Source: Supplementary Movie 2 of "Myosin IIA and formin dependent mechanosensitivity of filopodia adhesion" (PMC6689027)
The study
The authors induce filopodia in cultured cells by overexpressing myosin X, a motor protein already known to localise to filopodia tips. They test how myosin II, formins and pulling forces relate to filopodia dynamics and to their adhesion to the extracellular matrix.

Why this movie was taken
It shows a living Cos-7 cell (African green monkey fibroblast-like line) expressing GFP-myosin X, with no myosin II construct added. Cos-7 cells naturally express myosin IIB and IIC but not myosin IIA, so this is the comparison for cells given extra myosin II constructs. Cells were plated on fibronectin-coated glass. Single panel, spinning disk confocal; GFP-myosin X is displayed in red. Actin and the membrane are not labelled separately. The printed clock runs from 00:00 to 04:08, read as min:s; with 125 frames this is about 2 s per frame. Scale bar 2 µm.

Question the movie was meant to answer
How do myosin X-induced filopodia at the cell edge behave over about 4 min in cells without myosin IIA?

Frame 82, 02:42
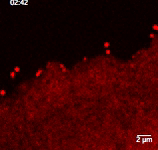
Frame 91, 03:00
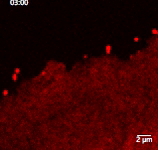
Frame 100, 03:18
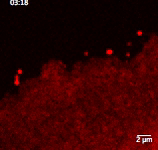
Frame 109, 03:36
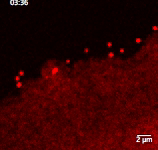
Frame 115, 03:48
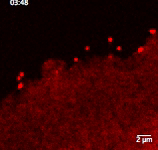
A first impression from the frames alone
A remnant of an absorbed filopodium may seed the next one. Seen: after the hooked pair collapses, its cluster dims to weak spots by 02:42. A faint spot recurs at the same shoulder in most sampled frames (02:50, 02:56, 03:04, 03:10, 03:18, 03:24), sharpens by 03:32 and moves clear as a new tip. The notes called the remnants gone and the later tip new, without linking them. Established: myosin X clusters at the edge before filopodia form in other Cos-7 work. Inference: a collapsed tip complex may survive at the margin and restart growth, so disappearance may be dormancy and not full disassembly. The spot is near background and flickers, so continuity is not proven.

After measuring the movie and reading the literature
New filopodium starts beside a collapsed one
In one event in one cell, a collapsed finger-like protrusion left a weak motor-protein spot at the cell edge for over half a minute, but the next protrusion grew from a second spot about 0.7-0.8 micrometres away, and new protrusions did not favour old collapse sites in the two other movies counted.

The reader proposed that a filopodium collapsing into the cell edge leaves a dormant tip complex that later restarts. The tests come first. Whether the new tip is the same spot came out against. Whether starts favour old collapse sites came out against in two other movies and was not significant in this one. Whether the same molecules are reused cannot be tested here.

What is seen, in one event in one cell: as the hooked pair is absorbed, its myosin X breaks into two spots on the bulge shoulder, and the upper one lingers and drifts with the edge. A convex edge alone can look like a faint spot, so I compared it with a uniform cell of the same outline; the remnant exceeds that by about two to three times for most of frames 82-97. It is real and lasts over 30 s.

At frames 98-102 two spots are present, about 0.7-0.8 µm apart, with a dip between them. The one further up the bulge brightens, moves along the margin and leaves as the new filopodium. The old one is still faintly fitted beside it at frames 103-105. From stills the two read as one flickering spot.

Several measurements limit this. By spot fitting the old patch had not faded to background when the new one appeared, and it dims as the other brightens, as transfer of material would look. Two-spot pairs occur elsewhere on the rim, and the automatic search missed this one. A separate start is therefore the likelier reading, not a proven one.

Other sites do not rescue the idea. A strong remnant on the left was carried inside the bulge and started nothing. On the right, a tip started where one had faded about 80 s before, although contrast in between was mostly at rim level. Two of three late starts lay near one of five collapse sites (P=0.09). Automatic counts in Movies 7 and 5 gave 34 of 68 and 12 of 38 starts near collapses, slightly below chance; those tracks are noisy.

The source paper uses this movie for short lifetimes, and I found no mention of restarts. The general event is already in print: a 2024 U2OS study describes, in a video legend, a myosin X punctum dimming on return to the cell body before becoming the site of new growth, and a 2017 Cos-7 study describes puncta gathering along the edge before initiation. What is left is one ambiguous instance. Photoconverting a tip before collapse would decide it.

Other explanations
1) Part of the remnant splits off or slides back and seeds the tip (about 30%). For: reciprocal amplitudes, under 1 µm apart, a maximum at (60,64) in f91 and f98, shoulder signal never wholly lost (minimum 28 in a window holding both spots, f98-102). Against: a jump of about 5 px in 2-3 frames while the old spot stays in place; no excess of starts at collapse sites. Untested: molecular identity.
2) A permissive site, with no surviving material (about 10%). For: at the right margin a tip fades at about f45 and a spot appears at (132,56) by f82-86; between, contrast has median 18 and is under 25 in 28 of 36 frames, with a passing spot of 49 at f60. Against: in the main movie 2 of 3 late starts lie within 6 px of one of 5 collapse sites, P=0.09 (0.04 at 4 px, 0.15 at 8 px); no excess in Movies 5 or 7.
3) Noise or edge shape (about 5%): rejected for f82-97; possible for the weak new spot at f98-99.
Counter-case: the left remnant (contrast 78 at f90, mostly 33-54 through f110) is carried into the bulge and starts nothing by f125.

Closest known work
Nearest: PMC11527427 (opened, passages; eLife 2024, U2OS). The legend of Figure 4-video 3 describes a Myo10 punctum that decreases in intensity as it returns to the cell body, 'before becoming the site of new filopodium growth'. That is the claimed event, given as one example; I read the legend and did not see the video. Differs: cell type, and no claim that I found about dormancy. Left as new: only one ambiguous Cos-7 instance with a second spot.
PMC5651867 (opened, passages; Cos-7): myosin X puncta move laterally and fuse at the edge before filopodia start; tips also re-extend after retraction. Differs: fully absorbed tips are not followed in what I read.
PMC6689027: source (opened).
PMC10790087 and PMC2910478: search listing only.

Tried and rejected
First chance calculations used a faulty edge length (421 px, P=0.026; 327 px, P=0.042); the contour is 225 px, P=0.09. Plain brightness ranking put the old spot at only the 49th-73rd percentile at f98-102, but mixed in bright interior; DoG and spot fits give different decay, so 'at background' is dropped. Window counts at the five collapse sites overlap the shoulder for the (68,70) site and were not used for it. Starts and collapses in the main movie were chosen by eye from automatic tracks, so counts are soft; four other starts (f5-20) came before any counted collapse.

